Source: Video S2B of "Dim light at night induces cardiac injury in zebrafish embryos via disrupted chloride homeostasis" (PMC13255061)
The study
The authors expose zebrafish embryos to dim light at night, examine the heart and circulation, and test the role of zclca1, a calcium-activated chloride channel accessory protein, using knockdown and drugs.

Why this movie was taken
It is part of the zclca1 loss-of-function test. The embryo was injected with siRNA against zclca1. It carries gata1:DsRed, so erythrocytes are red; there is no second marker. Single panel, whole-embryo fluorescence view. According to the methods, blood-flow videos are of live, unanaesthetised fish held in 1% low-melting-point agarose, recorded continuously for at least 5 s on a fluorescence microscope. The exact age, frame interval and scale are not given for this movie, and no clock or scale bar is printed.

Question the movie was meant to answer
Where are the red blood cells in an embryo with reduced zclca1, and how do they and the heart move over time?

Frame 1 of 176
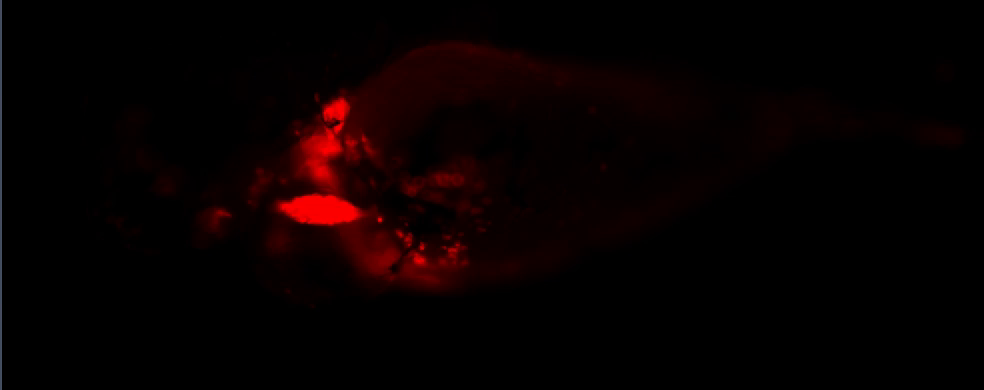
The system is the closed circulation of a live zebrafish embryo. In zebrafish, venous blood from the head, trunk and yolk surface gathers at the sinus venosus, fills the atrium, passes to the ventricle, and leaves through the outflow tract for the gills, head and trunk. Only erythrocytes are labelled here, through gata1:DsRed, so the heart muscle is unseen and its beat has to be read from the blood it holds and moves. The embryo received siRNA against zclca1. Calcium-activated chloride currents can shape membrane potential in excitable cells, so losing this accessory protein could plausibly disturb rhythm, contraction or vessel tone, and the movie tests whether blood still circulates.

In this frame, erythrocytes are concentrated near the heart, behind the head. A dense, sharply bounded spindle is probably blood filling a cardiac chamber or the venous inflow; its signal is saturated, so cell number cannot be judged. Patches beside it and scattered cells toward the yolk may lie in inflow veins or have pooled there, partly shadowed by dark, branched pigment cells. The trunk and tail show only a faint glow, without a clear column of erythrocytes, which suggests poor peripheral filling. One frame cannot separate stalled blood from moving blood, nor assign this pattern to the knockdown without the control.

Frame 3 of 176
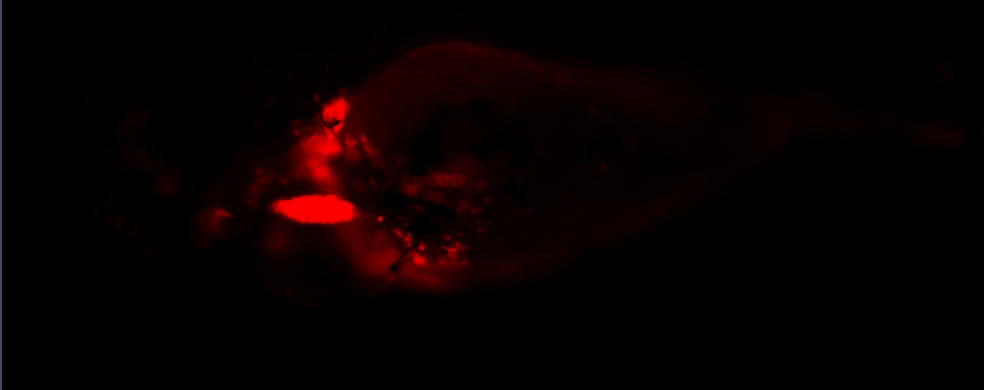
The heart is probably contracting and shifting its trapped-looking column of erythrocytes toward the head. The blood spindle loses the tapered point at its yolk-side end, which becomes blunt, while its head-side tip reaches farther forward. The shift occurs in a single frame step and then holds. This favours blood inside the beating heart over a pool in an inflow vein, narrowing the first note's options. A wave starting at the venous pole, as in normal zebrafish hearts, could squeeze blood forward this way, but movement of the whole heart wall, pulled by an unlabelled neighbouring chamber, would look similar.

The spindle keeps roughly the same size, and no stream of erythrocytes appears ahead of it, so movement does not yet show ejection. The patches beside the heart and the cells scattered over the yolk stay in place, which suggests stalled blood there, though the interval is too short to be sure.

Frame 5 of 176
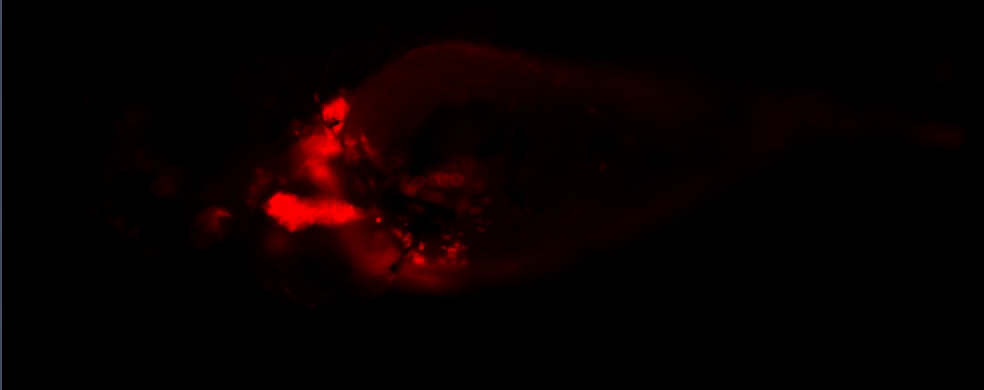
The heart is probably moving blood between two regions of its lumen. The head-side end of the erythrocyte column swells into a broad, angular mass, while the yolk-side half narrows, dims and regains its tapered tip. Contraction of the yolk-side part, perhaps the atrium, with filling of the next segment would explain this, as in normal zebrafish hearts. However, the column also lengthens at both ends, so relaxation and stretching of the heart, or blood sloshing within one chamber, remain possible. The change in shape argues against simple displacement of the whole heart.

The change takes one frame step, and the next frame is nearly identical. Because the previous note's hold may also be a repeated frame, it should not be read as a cardiac pause.

No erythrocytes visibly leave the column toward the head, and the neighbouring patches and yolk cells stay put. The heart is therefore mechanically active, but effective output is still not shown.

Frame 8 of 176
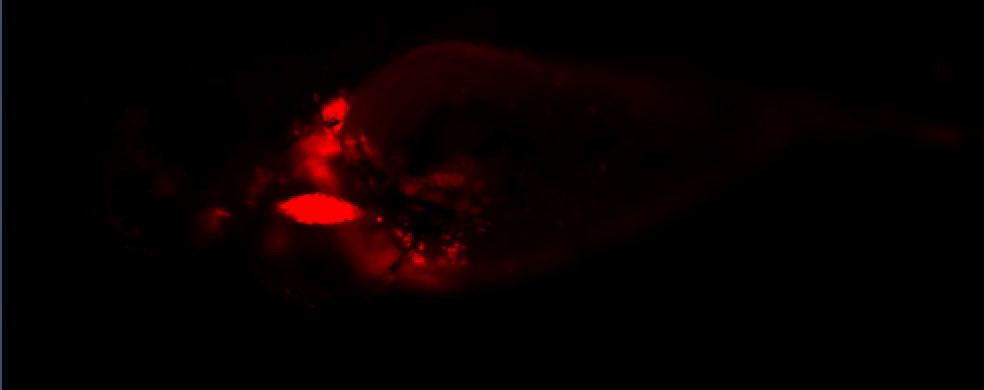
The heart has probably relaxed and refilled its yolk-side region, completing one mechanical cycle. The angular head-side mass of erythrocytes disappears, the narrowed yolk-side half becomes wide and densely filled again, and the blood regains a smooth spindle much like that in the first note. The yolk-side tip barely moves, as expected if the heart is anchored near its venous pole. This return supports a repeating beat over a one-off stretch.

The refilling blood could be fresh venous inflow after the head-side blood was ejected, or the same blood falling back through an incompetent or immature valve. No erythrocytes visibly advance toward the head, and the neighbouring patches neither drain nor brighten, so to-and-fro movement with little net output is plausible. Yet saturation hides cell number, and ejected cells could pass between frames, so backflow is not proven. The trunk and tail remain without a clear erythrocyte stream.

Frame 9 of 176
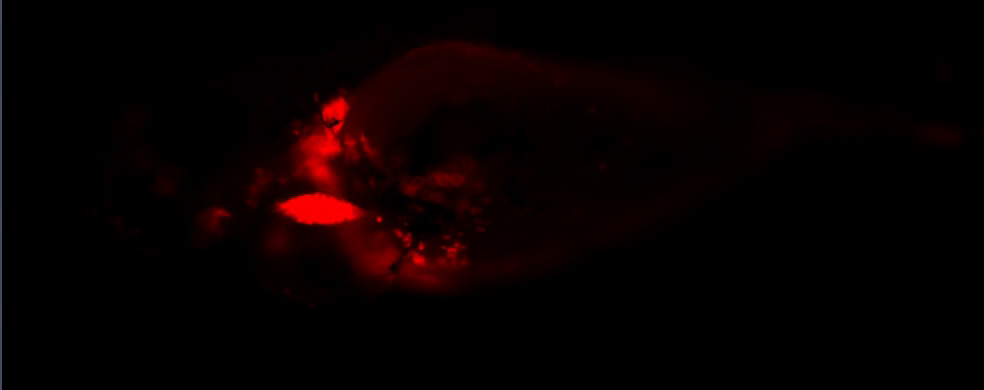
The heart shows no visible change over this single step: the erythrocyte-filled chamber keeps the same smooth, relaxed-looking spindle, and the blood patches beside it stay the same. Even the lone erythrocyte just beyond the yolk-side tip, and the cells scattered over the yolk, hold their exact positions.

So complete a match is better explained by a repeated frame, as suspected earlier, than by the heart resting in diastole. The interval therefore cannot support a pause between beats, nor count as further evidence that the cells near the inflow are stalled. It leaves open whether the chamber refilled with fresh venous blood or with blood that fell back.

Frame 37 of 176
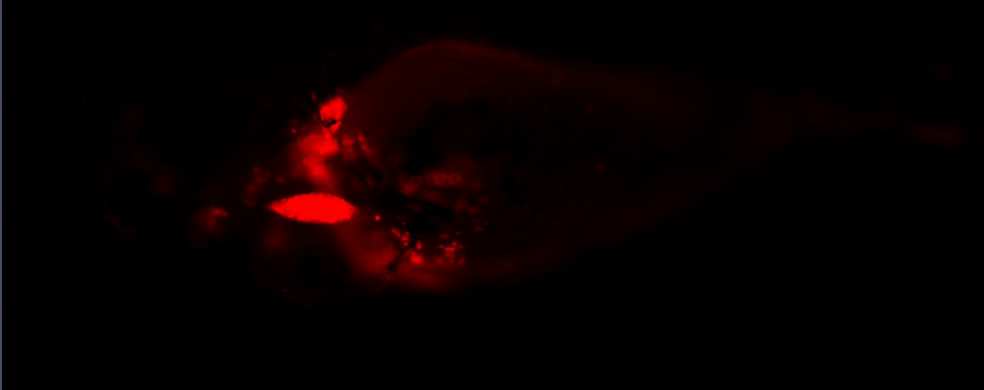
The heart keeps beating through repeated cycles, yet blood distribution does not visibly improve. The erythrocyte column swells toward the head as its yolk-side half narrows, then thins at its head-side end as the yolk-side half refills, before regaining the present spindle. This reciprocal filling, recurring in the same order, makes simple displacement of the whole heart still less likely. It fits alternating atrial and ventricular filling, but also blood sloshing within one lumen.

The column ends about as large as before, and the blood patches, yolk cells and lone erythrocyte near the venous end keep their arrangement. Unlike the single-step match, persistence over several beats supports stalled cells, possibly outside the main flow. With no erythrocyte column in the trunk or tail, the heart is probably recycling much the same blood, perhaps through weak valves or against blocked outflow. Balanced inflow and ejection remains possible because saturation hides cell number. Low output may follow zclca1 loss, but the scramble control must test that.

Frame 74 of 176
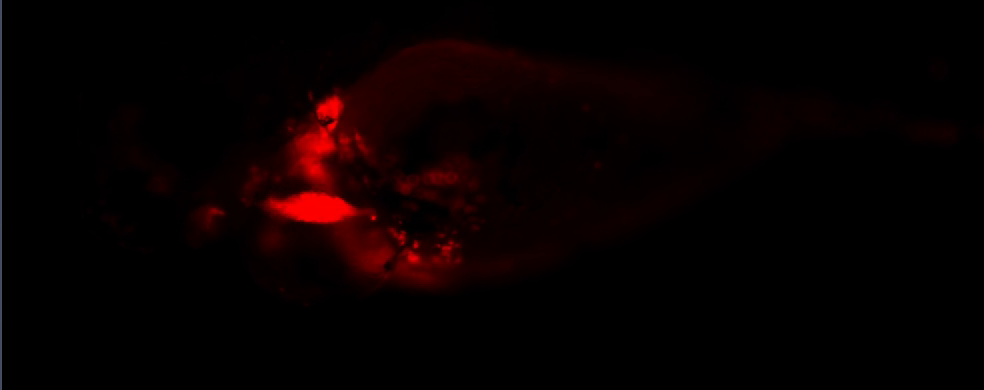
The heart keeps up its beat, and the blood distribution is essentially unchanged after many more cycles. The order also holds: the yolk-side half fills, the head-side end swells while the yolk-side half narrows, then the yolk-side half refills as the head-side end thins and dims. The head-side end fills every 7 to 8 frames, which is as even as the sampling can show, so contraction is probably still coordinated, with no obvious arrhythmia in the beats seen.

During refilling, as now, a faint thread links the yolk-side tip to the lone erythrocyte. It is already present while blood crowds the head-side end, and fades clearly only when the yolk-side tip blunts at the start of contraction. It could be a trickle of venous inflow, or blood drawn out as the venous pole stretches; blood pushed back should instead be plainest as contraction starts. The lone cell, which I placed possibly outside the main flow, may instead be lodged at this inlet.

The patches and yolk cells stay in the same arrangement, and the trunk still shows no erythrocyte column. Blood delivery therefore looks poor despite sustained beating, probably from weak output, backflow or blocked vessels. Whether zclca1 loss causes this still needs the control.

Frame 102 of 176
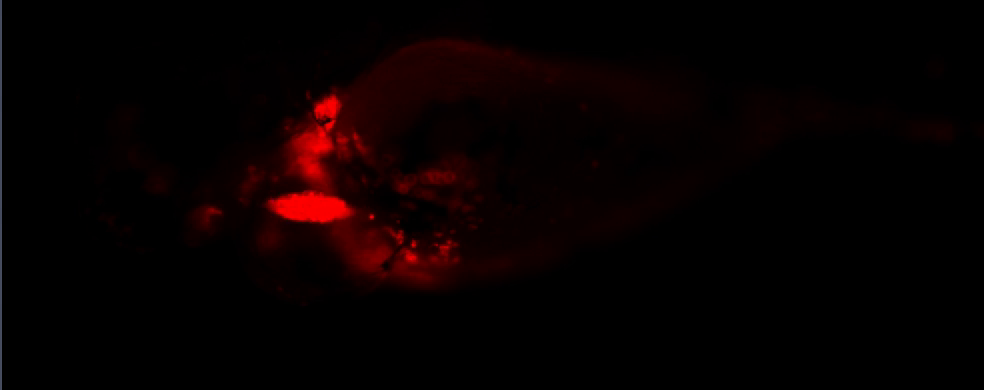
The heart is still beating in the same order and the blood distribution has not recovered. Erythrocytes fill the yolk-side region, shift headward as its tip blunts, and then a dimmer lobe appears beneath the head-side end while the yolk-side half is already densely filled. The lobe is gone in the present spindle. It probably marks a second chamber, perhaps the ventricle, holding fewer cells or lying deeper, which makes sloshing within one lumen less likely. Its disappearance could mean ejection, return to the first chamber or movement out of focus, and no erythrocyte stream appears toward the head.

The faint thread at the venous pole again fades when the tip blunts and is clearest as the column refills. This timing still favours inflow or stretching over blood being pushed backward.

The neighbouring patches, yolk cells and lone inlet cell persist, and the trunk still lacks an erythrocyte column. Sustained, ordered beating therefore points to poor output or blocked vessels more than rhythm failure; the control must test any zclca1 effect.

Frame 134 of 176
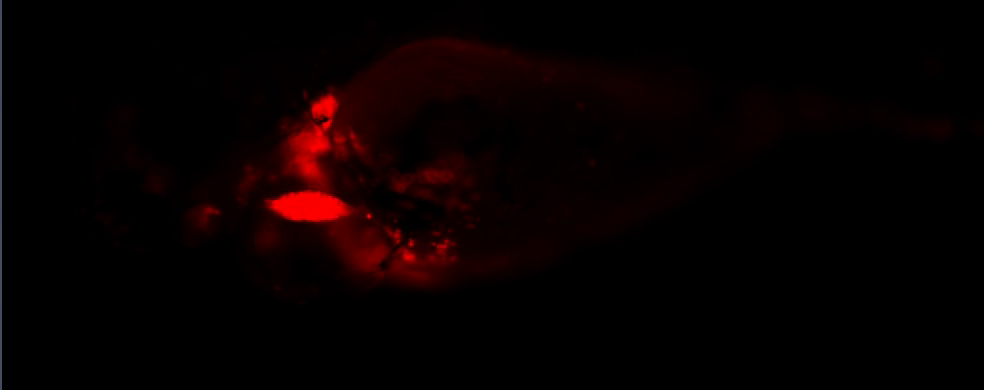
The heart is still pumping in a steady rhythm without changing where the erythrocytes are held. Its blood-filled spindle is about as large as before, so this chamber neither drains nor distends over many beats. Inflow must therefore roughly match what leaves, and with no erythrocyte column in the trunk both are probably small, although saturation could hide modest changes.

In the latest beat, blood shifts headward, the head-side end swells while the yolk-side half narrows and dims, then the spindle returns in one frame step. Earlier in this interval, two beats show the stage between: the yolk-side half is already dense while the head-side end still holds a dim, shrinking remnant. Overlap of this kind fits an atrium refilling as a ventricle empties, and the latest return probably looks abrupt because that stage fell between distinct images. The head-side mass bulges where I saw the dimmer lobe, which supports a second chamber, though backflow between the two is not excluded.

The neighbouring patches, yolk cells and lone inlet cell drift slightly with the embryo but keep their arrangement, supporting stalled blood. Too few circulating erythrocytes could also leave the trunk dark, and the control must test any zclca1 effect.

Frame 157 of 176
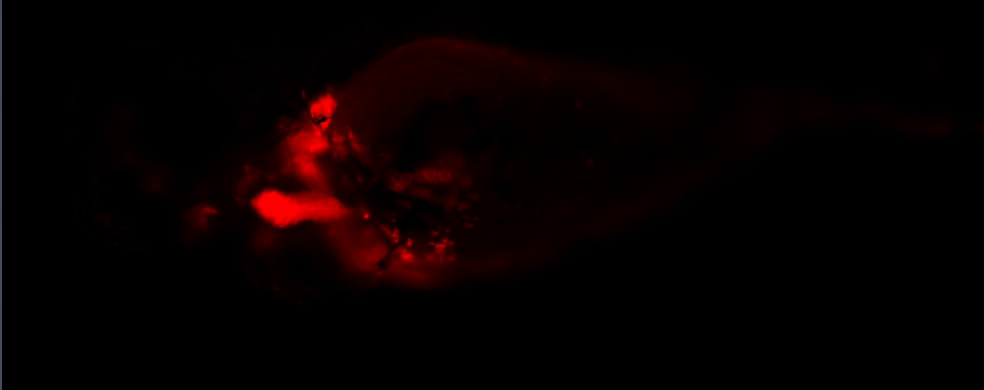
The heart is caught moving blood out of its yolk-side region into the head-side one, so its contraction remains strong enough to shift many erythrocytes late in the movie. The yolk-side half narrows and drops below saturation, which means fewer cells there, while the head-side end becomes a broad, dense mass. This fits atrial emptying into a filling ventricle, though the chambers are unlabelled, and the remaining glow suggests incomplete emptying or light from deeper blood.

In the preceding beat, the yolk-side half refilled while the head-side end still held a dimmer remnant, and only then did the spindle re-form. The same overlap as in earlier beats again fits normal atrial filling during ventricular ejection and gives no particular support to backflow.

The neighbouring patches and lone inlet cell keep their arrangement, and the trunk still lacks an erythrocyte column. Vigorous local transfer with little visible delivery still favours backflow, blocked outflow or scarce circulating cells over arrest.

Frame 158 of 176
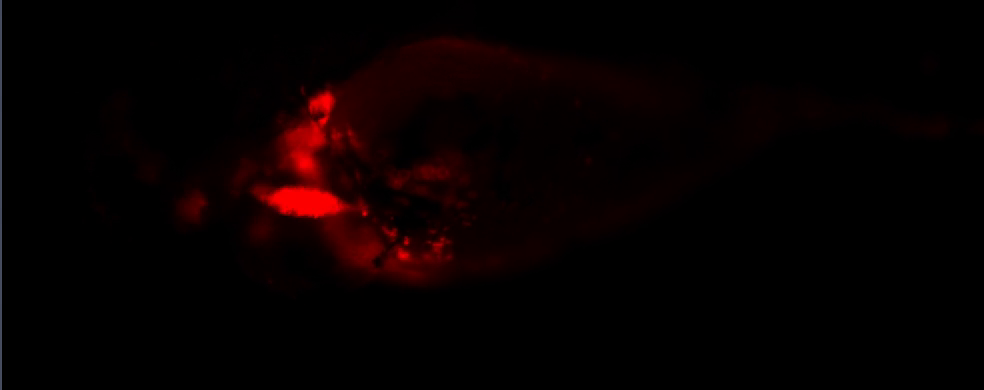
The heart has completed the exchange it was making in the previous frame: the head-side chamber has emptied and the yolk-side one has refilled. The broad head-side mass is gone, leaving a dim, tapered remnant, while the narrowed yolk-side half is again a dense, saturated spindle. This fits atrial filling as the ventricle ejects. The thread to the lone inlet cell is stronger with refilling, again favouring venous inflow or stretching.

The embryo also jerks its head in this step. The patch ahead of the heart and the faint glow around the eye both move forward and dorsally, more than three times as far as the cells over the yolk. The patch looks more diffuse, but its peak falls while its total signal hardly changes, so it has been carried along and partly defocused; this is not a pulse of ejected erythrocytes. The lower part of the patch beside the heart brightens slightly as its upper part dims, which also fits shifted tissue better than new inflow. The animal can thus still move its head, consistent with a live, unanaesthetised fish, although a mechanical slip is possible.

The trunk still lacks an erythrocyte column, so any forward output is probably small, and backflow remains possible.

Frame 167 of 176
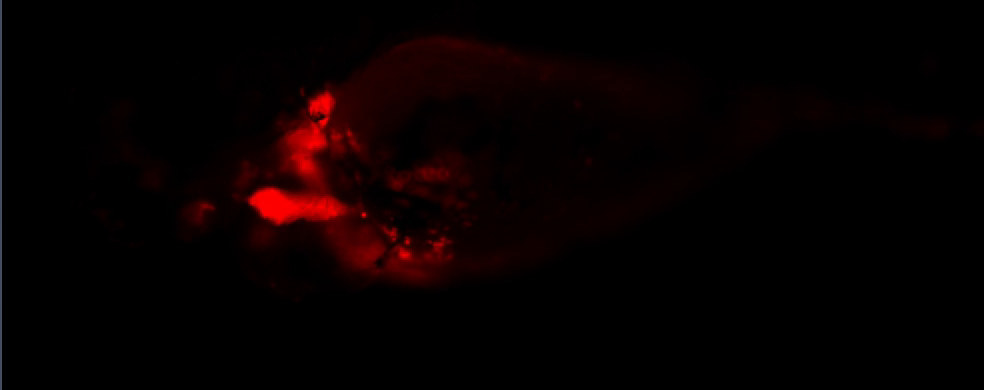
The heart runs through most of another beat: the yolk-side chamber, probably the atrium, finishes filling and then drives its erythrocytes into the head-side chamber, probably the ventricle. The dim head-side remnant shrinks away as the spindle becomes smooth and full. The yolk-side half then narrows and dims while the head-side end swells into a dense mass. The same order in successive beats suggests that conduction from venous to arterial pole still works.

The head settles after its jerk. The patch ahead of the heart and the glow around the eye move most of the way back together over the next two distinct images, and the patch sharpens to a compact hook again. Its recovery follows the head and not the phase of the beat, so it does not show drainage of an ejected pulse. The lower part of the patch beside the heart also dims again relative to its upper part, so its brightening was transient and not net accumulation.

The trunk still lacks an erythrocyte column, and beating continues without visible systemic flow.

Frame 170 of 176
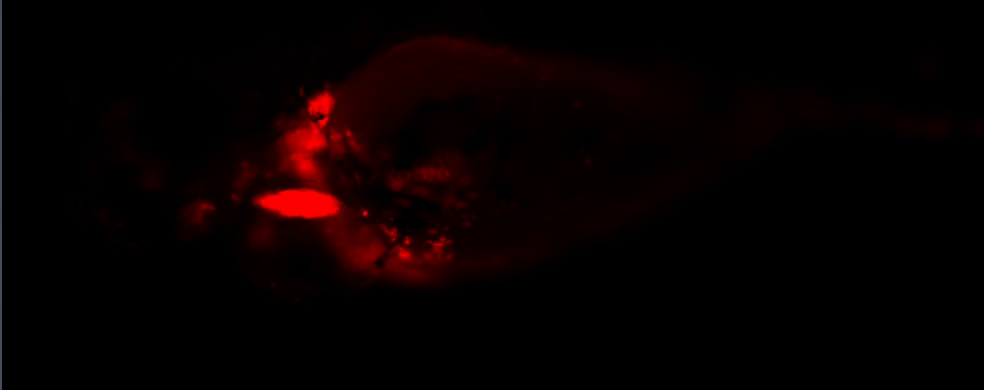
The heart has refilled its yolk-side chamber, probably the atrium, and appears to be starting the next contraction. The narrowed, dim half seen during transfer becomes a dense spindle in one frame step as the head-side mass disappears. The spindle's yolk-side end then blunts and both ends shift headward, while the lone inlet cell stays put. Squeezing that begins at the venous pole would explain this, although a tug from the unlabelled heart wall could contribute. The thread at the inlet, already present during transfer, persists with filling and fades as the end blunts, which again favours inflow or stretching over backward expulsion.

This refilling shows no dim head-side remnant, perhaps because that phase fell between frames, so fresh venous inflow and backflow remain hard to separate. The patch ahead of the heart stays compact and still now that the head has settled, although the heart has gone through filling and emptying, so nothing there marks an ejected pulse. Ordered beating therefore persists, but the trunk still lacks a visible erythrocyte stream.

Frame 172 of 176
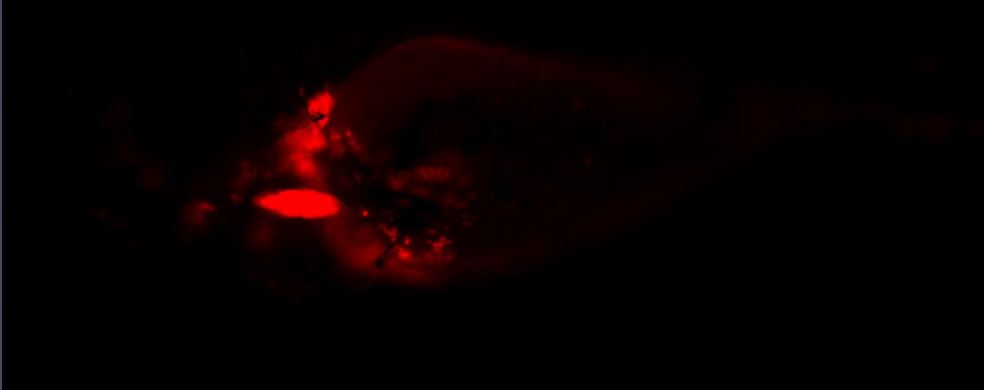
The heart shows no visible progress through its beat: the probable atrium stays densely filled with erythrocytes, its yolk-side end still blunt and its head-side tip still forward. The contraction I thought was starting in the last note has therefore not yet moved blood into the probable ventricle, and it remains unconfirmed.

The lone inlet cell, the patches beside the heart and the one ahead of it also match, so the same image has probably been repeated. A true pause between filling and emptying cannot be ruled out, but this hold is no evidence for one, or for further stalling of those cells.

If repeats are common, each beat is sampled by only a few distinct moments. The abrupt one-step exchanges in earlier notes may then partly reflect missed phases, so they say little about how fast the chambers contract or whether valves leak. The trunk still lacks an erythrocyte column.

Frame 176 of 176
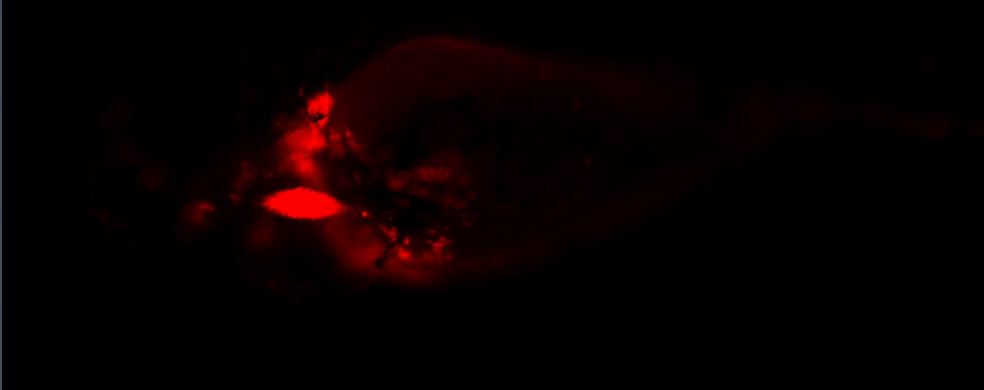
The heart completes the contraction left unconfirmed in the last note, then refills. The yolk-side chamber, probably the atrium, narrows and drops below saturation as erythrocytes crowd into the head-side chamber, probably the ventricle. The head-side mass then vanishes and the atrium is again a dense spindle. The blunt end therefore did mark early contraction at the venous pole, and conduction in venous-to-arterial order persists to the movie's end.

The inlet end again tapers toward the lone cell during transfer, before the atrium looks full. Early atrial relaxation drawing blood in could explain this timing, but so could stretching of the inlet.

The patch ahead of the heart stays compact throughout the beat, giving no sign of an ejected pulse. The neighbouring patches keep their arrangement and the trunk lacks an erythrocyte column. This embryo thus shows ordered beating with little visible peripheral delivery; backflow, blocked vessels or scarce circulating cells remain possible, and linking this to zclca1 needs the control.

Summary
In zebrafish, venous blood enters the atrium, passes to the ventricle and leaves through the outflow tract. Only erythrocytes are labelled here, so the beat is read from blood movement.

The probable atrium, dense with erythrocytes at frames 1 and 9, narrows and dims as the head-side chamber, probably the ventricle, fills (frames 5, 157, 167). It then refills (frames 8, 158, 176), in several beats while the head-side chamber still holds a dim remnant (frames 74, 158). There are 21 head-side fillings, one about every 8.5 frames, so beating was sustained and fairly even. Only about 60 of the 176 frames are distinct images, roughly three per beat, so fast phases are missed. The embryo drifts headward, which partly explains the stronger late kymograph signal; it does not mean stronger beats.

At frame 158 the head jerks forward and dorsally, more than three times as far as the yolk, and then mostly settles. This accounts for the shift of the patch ahead of the heart, without any ejected pulse.

Erythrocyte patches near the heart persist, and no trunk column appears.

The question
Most visible erythrocytes lie in the heart, in patches beside and ahead of it, and scattered over the yolk; the trunk and tail show only faint glow (frames 1, 102, 176). Cells in the heart shuttle between two regions in a repeating order (frames 5, 8, 157, 158, 167, 176). Outside it, cells keep their arrangement apart from drift and the head jerk.

The probable scramble control (Video S2A) differs clearly: erythrocytes move through its branchial arches, trunk vessels, intersegmental vessels and the large vein in front of the yolk, probably the common cardinal vein. Its heart beats about every 8.8 frames, so if both files play at the same speed, slow beating does not explain the knockdown's poor delivery.

The heart therefore beats with little visible peripheral delivery. Saturation, coarse sampling and a darker display than in the control leave net output, backflow and blockage unresolved. One embryo per group cannot show that reduced zclca1 caused this.

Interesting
1. The two blood-filled regions lie almost in line, above a dim rounded sac (frames 102, 167) that the control lacks. This could be a stretched, poorly looped heart in a swollen pericardium. In zebrafish treated with β-lapachone, linearly arranged chambers, pericardial edema and few or no circulating erythrocytes occur together (PMC3197495). Moderate confidence in the sac, low in looping, since viewing angle could mimic it. Brightfield and a myocardial reporter would test it in siblings.

2. Ordered beating coexists with an apparently empty trunk. This could mean valve leakage, a blocked outflow or too few circulating cells, with venous-to-arterial conduction preserved. Moderate confidence in the pattern, low in any cause. Fast light-sheet imaging with an endothelial reporter, tracer injection and erythrocyte counts would separate these.

3. Erythrocytes near the inflow and over the yolk keep their places through many beats (frames 1 to 176). After drift is removed, the patch beside the heart typically changes by about 2% between successive images, against about 11% for the control's vein in front of the yolk. The cells could be stalled in vessels, leaked into tissue or engulfed by macrophages. Moderate confidence that most are stationary, low in their location; some signal may be autofluorescence. Endothelial and macrophage reporters, plus unlabelled siblings, would tell.

